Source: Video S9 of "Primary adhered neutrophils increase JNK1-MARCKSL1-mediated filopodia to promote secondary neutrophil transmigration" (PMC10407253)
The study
The authors study how human neutrophils cross a layer of inflamed endothelial cells in culture, and use fluorescent sensors to follow kinase signalling in single endothelial cells while this happens.

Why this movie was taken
Human blood outgrowth endothelial cells (BOECs) stably expressing two kinase translocation reporters were treated overnight with TNFα and starved for 4 h; human neutrophils were then added about 2 to 2.5 min into the recording. Confocal time-lapse in three grey panels: left, JNK-KTR (mCherry); middle, transmitted light (labelled Brightfield), in which neutrophils can be seen; right, p38-KTR (mKO-MK2). Each reporter moves from nucleus to cytoplasm when its kinase becomes more active, and is read as the cytoplasm/nucleus intensity ratio. The nuclear marker is not shown. Frames about 30 s apart, about 15 min in total; the printed clock is min:s. Scale bar 20 µm.

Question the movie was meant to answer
Does the distribution of either reporter between nucleus and cytoplasm change in the endothelial cell after neutrophils are added, and if so, when?

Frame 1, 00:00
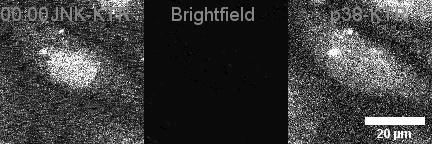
A single endothelial cell, part of a TNFα-inflamed layer, sits here before neutrophils arrive. Overnight TNFα is known to make endothelium display E-selectin, ICAM-1 and VCAM-1, which capture leukocytes; their clustering, and mediators released by neutrophils, can signal back into the endothelial cell. The experiment asks whether that contact engages the stress kinases JNK and p38. Each reporter moves from nucleus to cytoplasm within minutes when its kinase outweighs the phosphatases: phosphorylation weakens import of JNK-KTR and favours its export, while p38 binding and phosphorylation of MK2 mask its import signal and expose its export signal (PMC3990705).

At this moment JNK activity appears low: JNK-KTR is concentrated in an oval about 18 µm long, which must be the nucleus, and the surrounding cytoplasm is dim. The early JNK response to TNFα has therefore probably subsided, as it usually does within hours. p38-KTR is spread more evenly through nucleus and cytoplasm, with no clear nuclear edge. BOECs recorded by the same authors before TNFα have a similar p38-KTR balance, and many of their nuclei turn dark once TNFα acts, so this is probably the sensor's resting state more than a sign of basal p38 activity. Bright perinuclear spots appear in both reporter channels, so they are probably lysosomes or reporter aggregates and say little about kinase activity. Transmitted light shows no neutrophil, so this is the baseline for the cell's own later changes.

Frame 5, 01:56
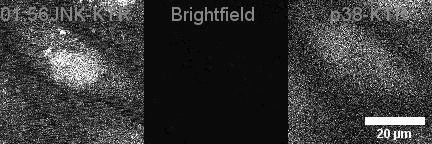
The endothelial cell holds its resting state over these two minutes, with no sign that either stress kinase is being switched on. JNK-KTR stays concentrated in the nucleus in every frame, so import still outpaces export. Because this reporter can shift within minutes, its stability suggests that low JNK activity is a steady state in this TNFα-treated, starved cell, and that imaging alone has not visibly triggered a stress response.

p38-KTR also keeps its even spread between nucleus and cytoplasm through 01:27. Its abrupt dimming at 01:56 should not be read as p38 signalling: the spots and the neighbouring cell fade too, whereas translocation would move reporter between compartments within this cell. A brief loss of focus during that exposure, perhaps from handling as neutrophils are added, is more likely. No neutrophil is recognisable yet, so this is still pre-contact baseline, with the last p38 point unreliable.

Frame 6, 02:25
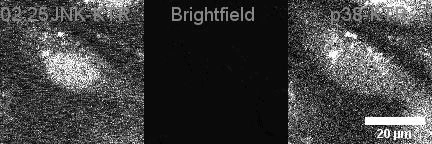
The endothelial cell is still at rest as the neutrophils are being added. p38-KTR has returned to its earlier even spread through nucleus and cytoplasm, and the perinuclear spots and neighbouring cells brightened with it. This quick, shared recovery supports a focus disturbance at 01:56; a pulse of p38 activity would have shifted reporter between the cell's own compartments, leaving the nucleus darker than the cytoplasm, and no such pattern appears.

JNK-KTR remains concentrated in the nucleus, with its cytoplasm-to-nucleus balance at the level of the first two minutes. Handling has therefore not visibly activated JNK so far.

A body of some kind is passing the cell's far, tapered end: a diffuse glow appears there in the p38 channel, together with a faint curved outline in transmitted light, and the JNK-KTR panel shows nothing to match. The glow has no cell shape and is confined to one channel, so it is probably something drifting out of focus during the addition and says nothing about p38. The outline is too weak to call a neutrophil. Added neutrophils probably still have to settle before they can engage the adhesion molecules, so any contact-driven response should come later.

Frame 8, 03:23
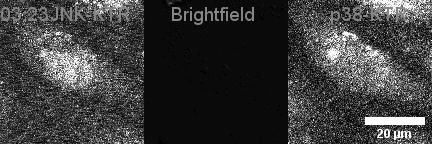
The endothelial cell still shows no clear stress-kinase response, although the first neutrophil may now be reaching its surroundings. At 03:23 a small, refractile object appears at the edge of the transmitted-light view, roughly 15-20 µm from the nucleus. It is probably part of a neutrophil settling onto the layer, but too little is visible to confirm this or to show whether it touches this cell or a neighbour.

JNK-KTR remains mainly nuclear. The nuclear edge is slightly softer at 03:23, but the cytoplasm-to-nucleus balance is still within its baseline scatter, so export is not established. p38-KTR stays spread through nucleus and cytoplasm. The glow at the cell's far end at 02:25 has gone by 02:54, and that region is back at the level it had in the first two minutes, which fits an object passing by and weighs against any p38 response there.

If the cell does respond to neutrophils, the delay could reflect settling and adhesion followed by kinase activation and reporter export.

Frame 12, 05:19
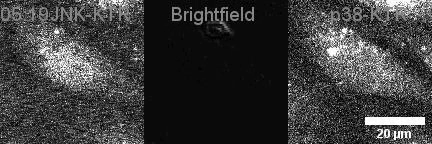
The endothelial cell is probably starting to activate JNK, as the first neutrophil crawls up close. JNK-KTR is still mainly nuclear, but its nuclear signal falls while the cytoplasm gains slightly, so the cytoplasm-to-nucleus ratio rises from about 0.23 at rest to 0.3 at 04:50 and 0.34 at 05:19, beyond the baseline scatter. The change is small, yet opposite shifts in the two compartments over successive frames fit early export better than noise or bleaching. p38-KTR still spans nucleus and cytoplasm without a dark nucleus, so no matching p38 response is visible.

The object glimpsed at 03:23 is probably the same neutrophil: it travels inward from the margin over the following two minutes, and by 05:19 it is an irregular, elongated body about 9 µm long, roughly 5 µm from the nucleus. Its rough path, about 15-20 µm in two minutes, and its non-round shape fit a neutrophil crawling on adhesion molecules, typically through LFA-1 and Mac-1 binding ICAM-1, better than one drifting free. It lies near the border with the brighter neighbour, so which endothelial cell it touches is uncertain, and nothing yet shows it crossing the layer. Because the JNK shift emerges only about two minutes after the addition and while this neutrophil is still approaching, contact, released mediators and the disturbance of the addition itself all remain possible triggers.

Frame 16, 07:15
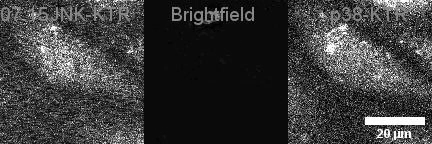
The endothelial cell's JNK response is now building steadily and plainly. From 05:48 the nucleus keeps fading and its edge blurs, while the cytoplasm toward the tapered far end holds its gain, and the cytoplasm-to-nucleus ratio of JNK-KTR climbs from about 0.37 at 05:48 to 0.47 at 07:15, twice its resting value. A gradual climb over several minutes is what slow net export of a nuclear pool should give once JNK outweighs the phosphatases. Fading of the nucleus without a matching loss in the cytoplasm fits export better than bleaching. The perinuclear spots stay visible, so defocus is a less likely cause.

p38-KTR remains spread through nucleus and cytoplasm without a darkening nucleus, so no matching p38 response is visible.

The neutrophil stays close by, changing shape and direction: it reaches inward at 06:46 and is back near the margin at 07:15. That suggests crawling and probing rather than proven crossing. ICAM-1 engagement can activate JNK within minutes in brain and skin endothelium, along with ERK and p38 (PMC5421301), so it could drive JNK here, as could released mediators; the timing alone cannot distinguish them, or exclude an effect of the addition itself.

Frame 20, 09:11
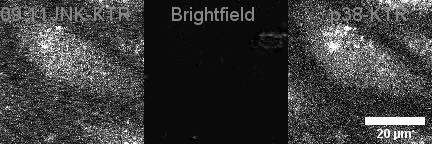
The endothelial cell's JNK response goes on strengthening before levelling. The cytoplasm-to-nucleus ratio of JNK-KTR rises from about 0.47 at 07:15 to 0.53-0.55 around 08:00 and close to 0.6 by 09:11, by which time the former nuclear area nearly blends into the cytoplasm around it, apart from the perinuclear spots. A lasting change in the balance of import and export explains this better than noise. The nucleus stays a little brighter than the cytoplasm and never becomes darker, so the response looks moderate.

p38-KTR still spans both compartments. It looks slightly dimmer in the cell body by 09:11, without a nuclear gap; nucleus and cytoplasm fade together, which fits bleaching and not p38 activation.

The neutrophil extends inward again at 07:44, then between 08:13 and 08:42 becomes a broad, low-contrast body about 11 µm wide near the border with the neighbour, and moves roughly 10 µm away by 09:11. Losing refractility while spreading can accompany passage beneath endothelium, but flattening on top is also possible. The JNK shift began before this change, so a completed crossing was probably not its trigger.

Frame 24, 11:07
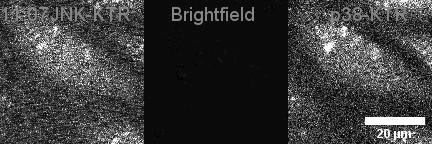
The endothelial cell keeps JNK active after the neutrophil leaves, so sustaining the response does not seem to require that neutrophil close by. The neutrophil is half out of view by 09:40 and gone by 10:09, yet JNK-KTR stays blended across nucleus and cytoplasm through 11:07, with no sharp nuclear outline returning. Upstream kinases probably still outweigh the phosphatases; released mediators or contacts elsewhere on this large, flat cell could also maintain the signal. With no clearly dark nucleus, export has probably reached a moderate plateau.

p38-KTR remains spread through both compartments without a nuclear gap, so the cell still shows no p38 response alongside JNK.

A faint, low-contrast feature a few micrometres across advances from the opposite side toward this cell, about 12 µm in two minutes. That pace suits a crawling neutrophil, perhaps partly beneath the endothelium, but it is too faint to exclude debris or to show crossing.

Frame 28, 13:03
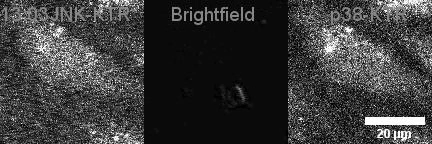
The endothelial cell keeps its moderate JNK response, and the arrival of a second neutrophil beside it does not visibly strengthen that response. JNK-KTR stays blended across nucleus and cytoplasm in every frame, with neither a sharp nuclear outline returning nor a dark nucleus emerging, so activity is probably holding a plateau. p38-KTR remains spread through both compartments, still without a convincing shift.

The new neutrophil enters by 11:36 and covers roughly 12 µm in the next half minute. It then nearly stops along the cell's flank, changing shape over the following minute while moving only a few micrometres. Fast travel followed by slowing fits a loosely held cell gaining firmer, integrin-mediated adhesion. Its paler, banded outline at 13:03 could reflect spreading or the start of crossing, but neither is shown.

The faint feature noted earlier moves back and forth rather than continuing its advance, which weakens its reading as a crawling neutrophil.

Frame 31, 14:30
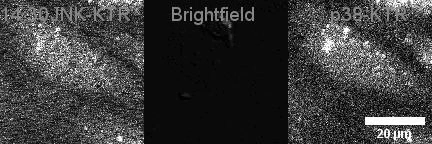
The second neutrophil ends its pause and crawls across this endothelial cell, whose JNK response stays on without visibly strengthening. At 13:32 the neutrophil is spread and irregular, about 14 µm wide, and overlaps the end of the nuclear region. It then contracts as it passes over the cell's tapered side at 14:01 and reaches the dark gap toward the brighter neighbour by 14:30. That is roughly 25 µm in under 90 s from its resting place, fastest in the last step, so its earlier slowing was brief probing rather than lasting firm arrest. Spreading then compacting fits crawling by turnover of integrin bonds, but these frames cannot show whether it travels above or beneath the layer.

JNK-KTR remains blended across nucleus and cytoplasm, with no sharp nuclear outline returning: activity has been raised for nearly ten minutes since it first became detectable near 04:50, and level for the last five or so. p38-KTR still shows no convincing shift, even with a neutrophil passing directly over or under the cell. JNK therefore appears to respond selectively after neutrophil addition, although one noisy cell without a neutrophil-free control cannot establish the cause.

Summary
A TNFα-inflamed endothelial cell carries adhesion molecules that let neutrophils attach, and this movie asks whether their arrival engages its stress kinases. JNK-KTR leaves the nucleus when phosphorylation shifts the import-export balance. In the MK2-based p38 sensor, p38 binding and phosphorylation mask the import signal and expose an export signal (PMC3990705).

From 00:00 to about 03:30 the cell kept JNK activity low, with JNK-KTR concentrated in its nucleus. Neutrophils were added at about 2 to 2.5 min, and one probably reached the area near 03:23 and was crawling close by at 05:19. The nucleus began to lose JNK-KTR while the cytoplasm gained it, a shift that probably started between 03:00 and 04:00 and exceeded baseline scatter by 04:50. The cytoplasm-to-nucleus ratio rose gradually, from about 0.23 at rest to 0.47 at 07:15 and near 0.6 by 09:11, and stayed there through 14:30, so JNK activity reached a moderate plateau. The first neutrophil had left view by 10:09. A second entered by 11:36, slowed, then crawled across the cell by 14:30. p38-KTR kept the same balance, about 0.8, throughout. No crossing was demonstrated.

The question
Yes for JNK-KTR: it moves from mainly nuclear to nearly blended, with the nucleus still slightly brighter. The shift is detectable from about 04:50, roughly two and a half minutes after neutrophils were added, and levels off around 08:30 to 10:30. Compare 00:00 and 02:25 with 05:19, 07:15, 11:07 and 14:30. It does not visibly reverse. p38-KTR shows no convincing redistribution; its drop at 01:56 was shared with neighbouring cells and quickly recovered, so it was probably a focus disturbance, and the glow beside the cell at 02:25 was a passing object.

The movie answers the question partly. The JNK change is clear, but noise and clipped bright nuclear signal blur its onset and, without the nuclear marker, a small p38 shift could be missed. The onset follows the addition so closely that the disturbance of adding fluid competes with neutrophils as the cause. In a companion movie, ERK and Akt reporters in another BOEC changed little after neutrophils arrived, so such an addition does not push every reporter out of the nucleus; a neutrophil-free addition with the JNK reporter is still missing.

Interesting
1. JNK appears to respond without p38, although lymphocyte contact through ICAM-1 is reported to activate both, with ERK, in other endothelium (PMC5421301). An insensitive p38 sensor is a weaker explanation: BOECs given acute TNFα start from nearly the same resting balance in another movie of this study, then both reporters leave the nucleus and many p38-KTR nuclei turn dark, with JNK-KTR reaching about 0.9. The response here is therefore weaker than to acute TNFα and lacks p38, which could reflect selective upstream kinases or p38 signalling desensitised by overnight TNFα. Confidence in selectivity in this cell is moderate. Test with anisomycin after overnight TNFα, JNK and p38 inhibitors, and phospho-kinase staining.

2. JNK activity begins to rise while the first neutrophil is still approaching, outlasts its stay nearby, and the second's passage does not visibly add to it. The cell may be responding to soluble mediators, to contacts out of view, to the addition itself, or with slow dephosphorylation. I am fairly sure of the timing and persistence, unsure of the cause. Test with neutrophil-conditioned medium, a medium-only addition, and ICAM-1 crosslinking or blockade.

3. The second neutrophil slows beside the cell, spreads, then compacts and crosses its area in under 90 s. It could be probing for a permissive site and rejecting it. The movement is clear, the purpose speculative. Test with labelled neutrophils, VE-cadherin and ICAM-1 in three-dimensional imaging, with and without integrin blockade.

